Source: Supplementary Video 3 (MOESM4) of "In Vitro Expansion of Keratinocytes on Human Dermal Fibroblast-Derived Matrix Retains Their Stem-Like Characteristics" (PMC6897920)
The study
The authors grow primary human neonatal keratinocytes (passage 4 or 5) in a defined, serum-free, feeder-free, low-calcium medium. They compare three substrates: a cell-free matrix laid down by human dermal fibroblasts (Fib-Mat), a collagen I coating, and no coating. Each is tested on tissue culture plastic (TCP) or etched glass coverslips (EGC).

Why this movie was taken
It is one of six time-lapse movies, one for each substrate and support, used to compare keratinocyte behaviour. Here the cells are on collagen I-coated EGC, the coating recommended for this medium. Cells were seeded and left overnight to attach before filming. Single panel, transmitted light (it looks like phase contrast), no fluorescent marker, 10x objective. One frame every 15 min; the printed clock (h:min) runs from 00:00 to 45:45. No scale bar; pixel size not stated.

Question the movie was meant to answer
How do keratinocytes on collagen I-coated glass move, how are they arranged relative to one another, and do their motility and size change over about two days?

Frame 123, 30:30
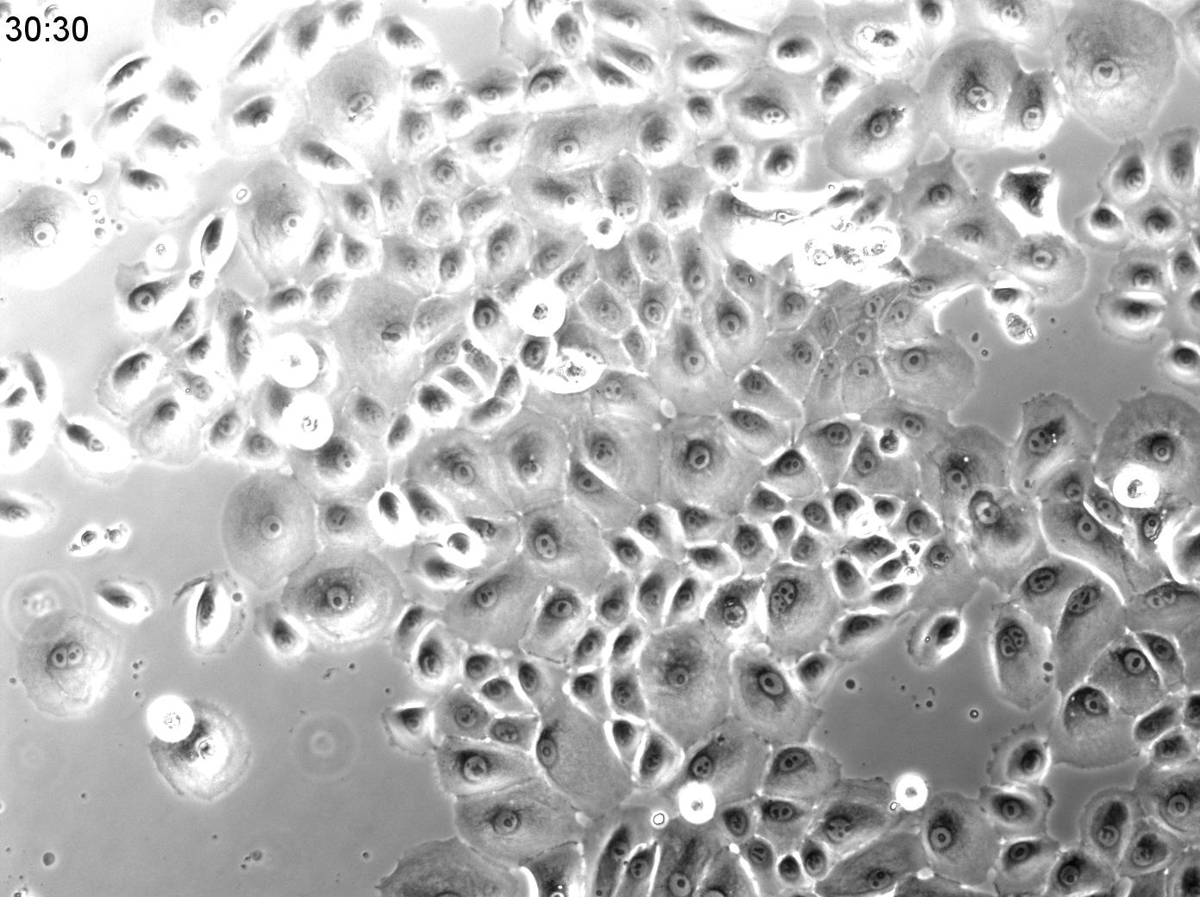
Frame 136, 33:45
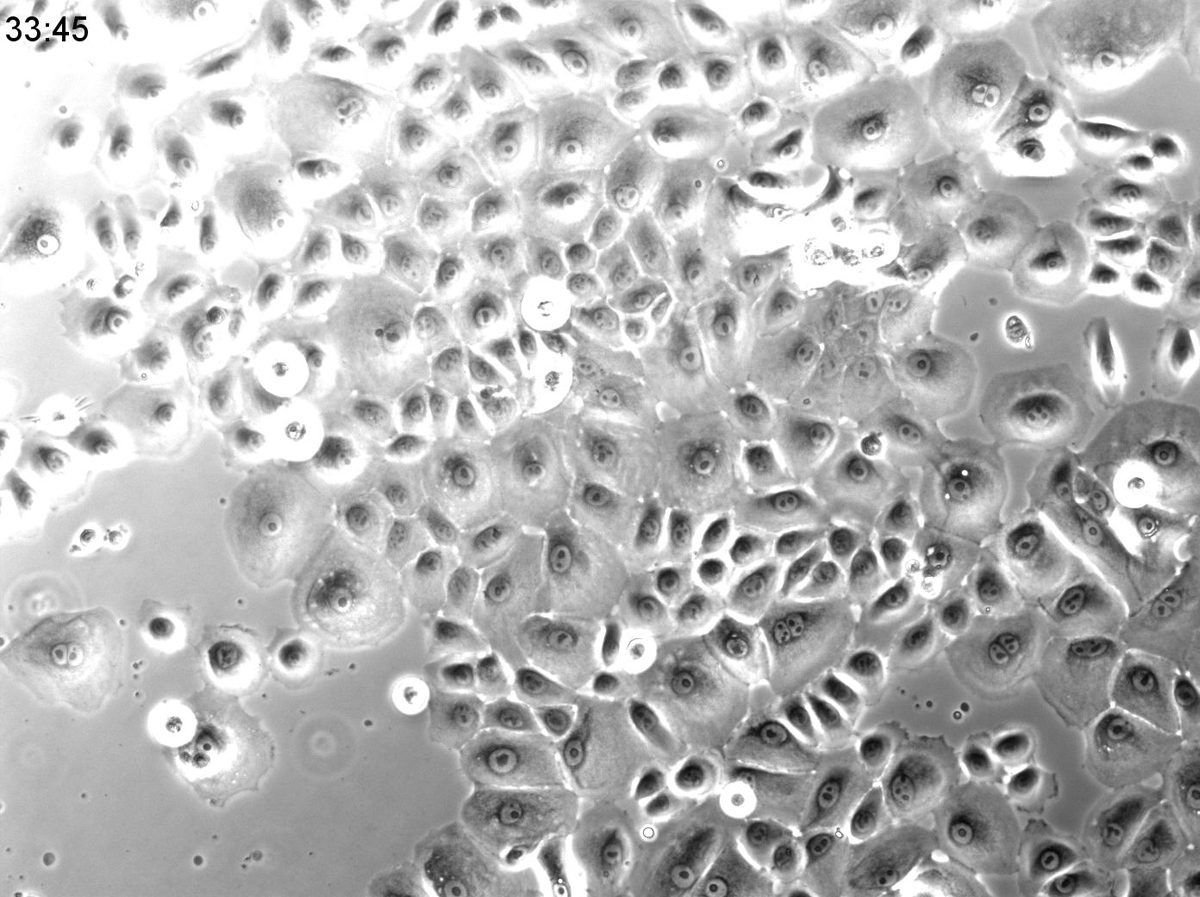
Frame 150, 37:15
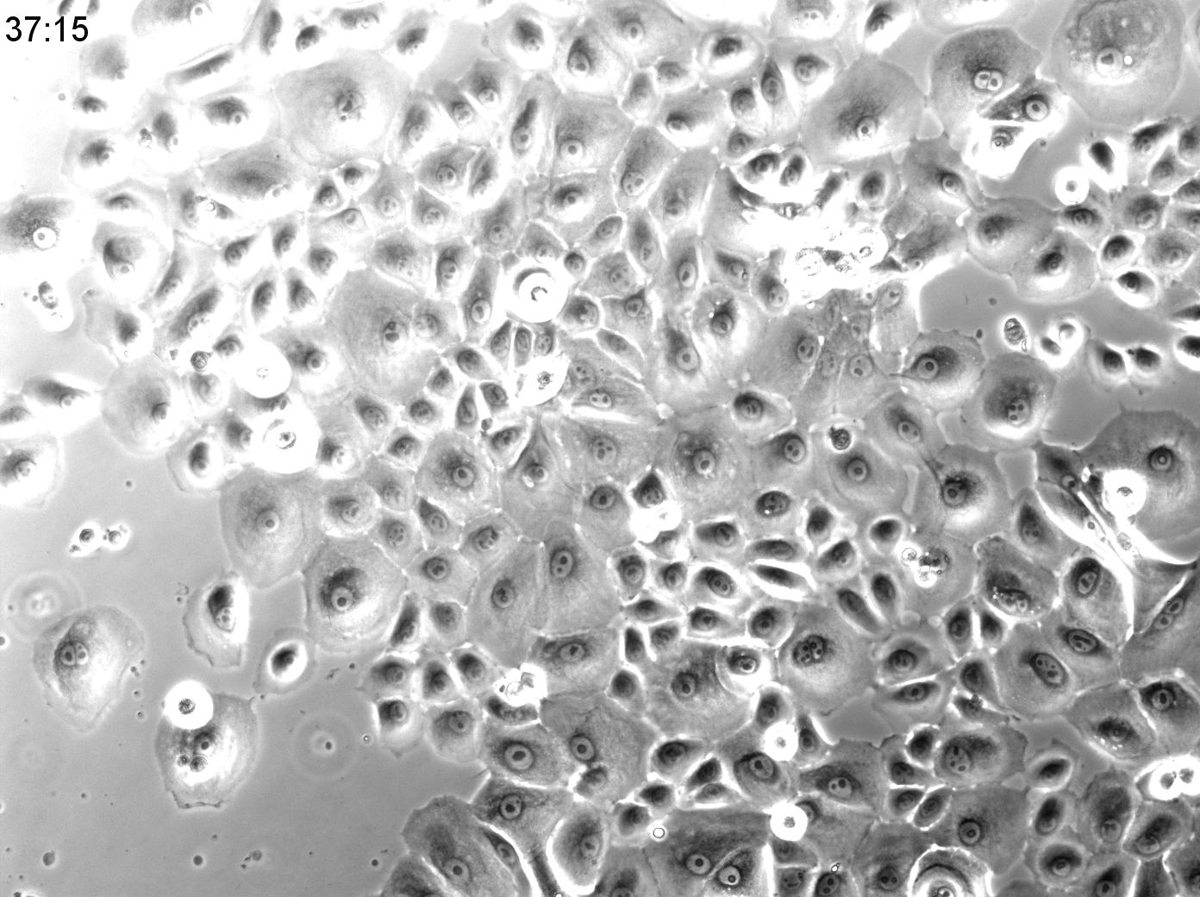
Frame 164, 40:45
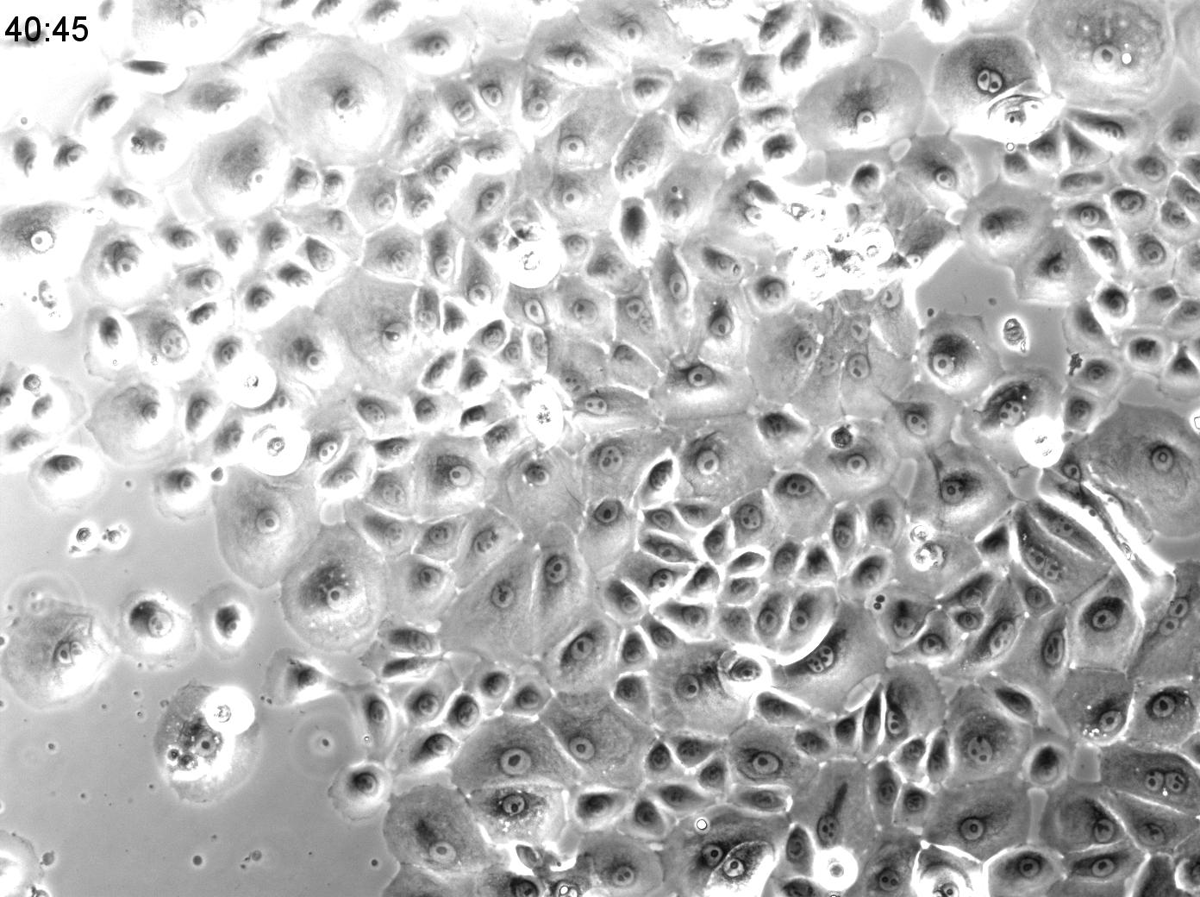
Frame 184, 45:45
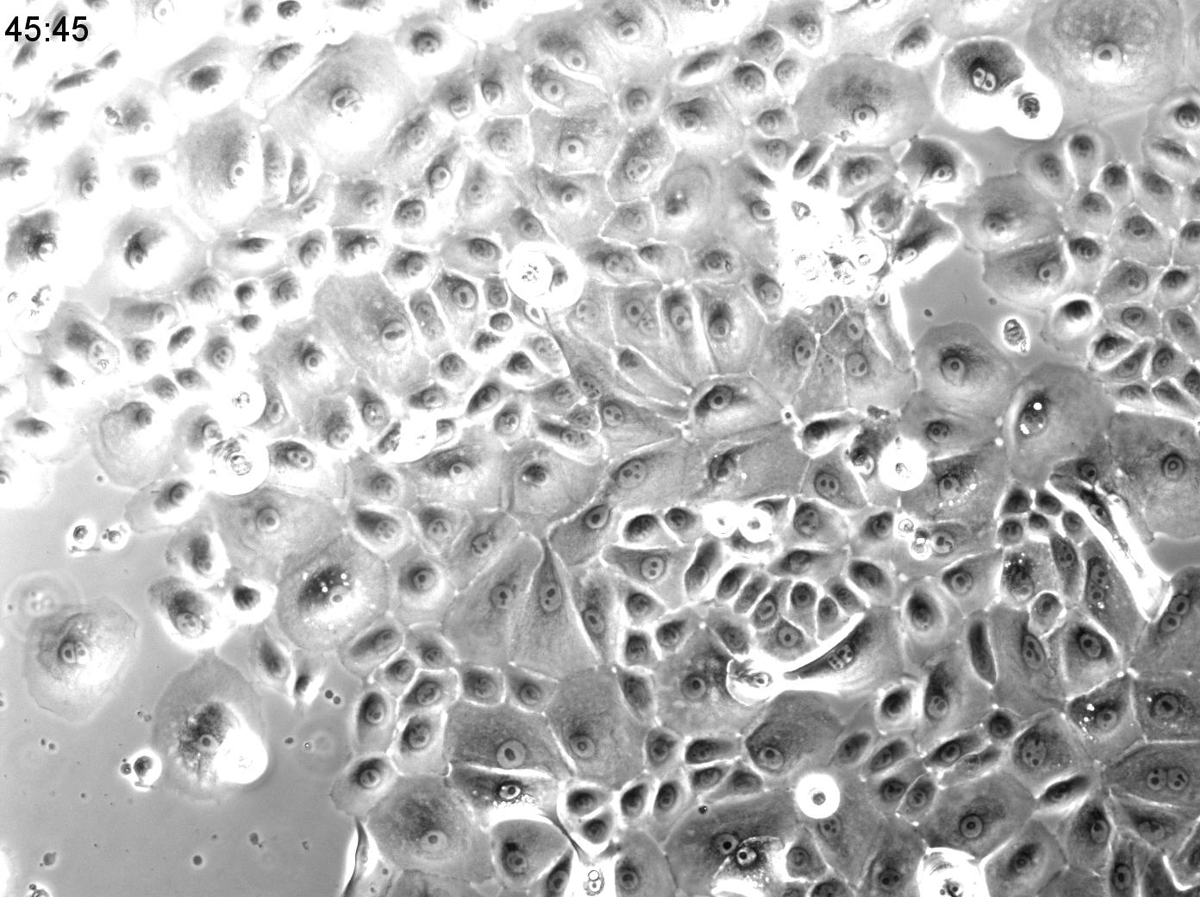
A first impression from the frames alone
Small cells segregate into a compact, curved-edged patch that stays separate from large flat neighbours for about 15 hours. Seen: from about 30:00 small cells stay packed in one area. The patch loosens while it streams into the inlet near 37:15, then by 39:00-45:45 it is a rounded cluster with bright seams, cupped by the drawn-out, bright edge of a large cell. Divisions occur inside it, and the boundary does not mix in the sampled frames even though cells elsewhere trade neighbours freely. Known: tissues can keep a boundary through differential adhesion, interfacial tension or contact repulsion, and human keratinocyte cultures contain proliferative and differentiating clones of different cell size. Inference: this could be a proliferative clone sorting from differentiated or senescent cells, with an interface held under tension. Crowding after local divisions could give the same picture without any sorting.

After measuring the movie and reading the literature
Small skin cells gather beside large flat ones
In one film of human skin cells, one packed patch of small cells formed from converging groups and kept all 18 of its followed members for its last seven hours, but before that cells entered and left as freely as elsewhere, and nothing here shows that the small cells actively sort themselves out.

The tests that would decide the first reader's idea, markers, clonal labels and a cut at the edge, cannot be run on these movies. Of those that can, several came out against it.

The patch itself is real. By about 39:00 a cobblestone of small, bright-seamed keratinocytes lies in the lower centre beside a large flat cell with two nuclei. Median radius is 22 px in the patch and 29 px elsewhere.

It was not separate for 15 hours. From 30:00 to 37:15, 6 of 11 tracked cells stayed in the outline and 5 entered; the median region elsewhere kept the same share. By eye, a flat cell with two nucleoli entered, rounded up, crossed and flattened at the far edge, and a compact cell left and spread. Two cells do not make a rule, but they show that compactness can change.

From 37:15 the edge held: 13 of 13 tracks from frame 150 and 18 of 18 from frame 157 stayed to the end, against about three quarters in shifted regions, though patch cells moved further. This is one patch, with an outline drawn afterwards and tracks mostly unchecked. Contacts told a weaker story: 83% of those across the edge lasted an hour, 78% inside and 89% outside.

Twelve of 20 long tracks reach back to frame 103 or earlier and come from the lower left (6), upper right (4) and above (2). The parentage of the other eight is unknown. Divisions add cells. One recent founder is therefore unlikely.

Across the field, size clustering at frames 140-184 is weak and falls to z 0-1.1 after density correction, but frame 130 stands out (z 3.2 corrected) and a second score gives corrected z 3.0 at frame 90 and 2.5 at 177. Fib-Mat on glass, the one movie of five with clear patches, clusters beyond density (z 2.1-6.9), so crowding may not explain everything. The other four movies are not a fair test.

The curved bright edge belongs to one cell. A similar crescent in the Fib-Mat movie faces apparently open matrix. Tension remains untested.

The source paper reports mixed sizes, pseudo-colonies and slower large cells. The nearest other paper opened describes dense small-cell colonies. What is left is a single late patch that lost no tracked member. I favour convergence and division in a slowing, filling culture, at about 60%.

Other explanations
1. Active sorting of proliferative from differentiated cells: about 15%. For: 18/18 retained after frame 157; clustering beyond density in Fib-Mat EGC and at main frame 130. Against: 6/11 retained and 5 entered before 150; 2 by-eye crossings with shape change; contact turnover across the edge close to that inside. Needed tests that cannot be run here: markers, clonal labels.
2. One recent clone: about 5%. Against: the 12 traceable tracks come from separate groups by frame 85-103. Older common ancestry, and the parentage of 8 late tracks, are open.
3. Large slow cells merely confine the patch: about 15% as the main cause; overlaps the best explanation. For: falling motility. Not separately tested.
4. Interface under tension: untested (needs laser cutting or myosin stain). One bright crescent on one binucleate cell, ending at a refractile rounded cell. In Fib-Mat EGC one large cell carries a similar crescent facing what looks like open matrix at frames 120-132, so the crescent does not need a packed patch. Phase brightness does not measure tension.
5. Tracking or post hoc outline inflating the late retention: about 5% as the whole account; it cannot make the visible patch.

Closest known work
PMC6897920 (source, opened in passages): same cells and movie; reports mixed sizes, colonies and the size-motility link. Left over: following one patch and its edge.
PMC6904747 (nearest other paper, opened in passages): human keratinocyte colonies are densely packed small cells with bright phase-contrast boundaries, and stem-cell colonies move more. Same: look of the patch and its motility. Differs: feeder culture, colonies against 3T3 cells, no edge with large keratinocytes.
PMC5537356 (abstract only): sorting at Xenopus embryonic boundaries by heterotypic tension; a mechanism not tested here.
PMC6658703 (abstract only): Delta-like 1/Jagged control of differentiation in cultured human epidermal cells; no segregation tracking in the abstract.
Memory only, not tested: cohesive clusters of Delta-expressing keratinocytes (Lowell, Watt).
What is left as new: in one patch, no tracked member left in the last 6.75-8.5 h after free crossing earlier.

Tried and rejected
Watershed areas and like-neighbour fraction: z -3.0 to 0.1, that is, no clustering or the reverse; areas leaked between flat cells and bias this negative, so it is not used, but it did go against segregation. The same areas are too noisy to measure spreading of tracks 88 and 180, which rests on the eye. LoG score kept as a second proxy; it mixes size and contrast and disagrees with the radius measure at frames 90 and 130. Retention against shifted outlines is post hoc. Tension cable: untested. Not run, no calls left: blind outlines, by-eye check of all 18 tracks, retention in the Fib-Mat EGC patch, view of the Fig S7 picture.

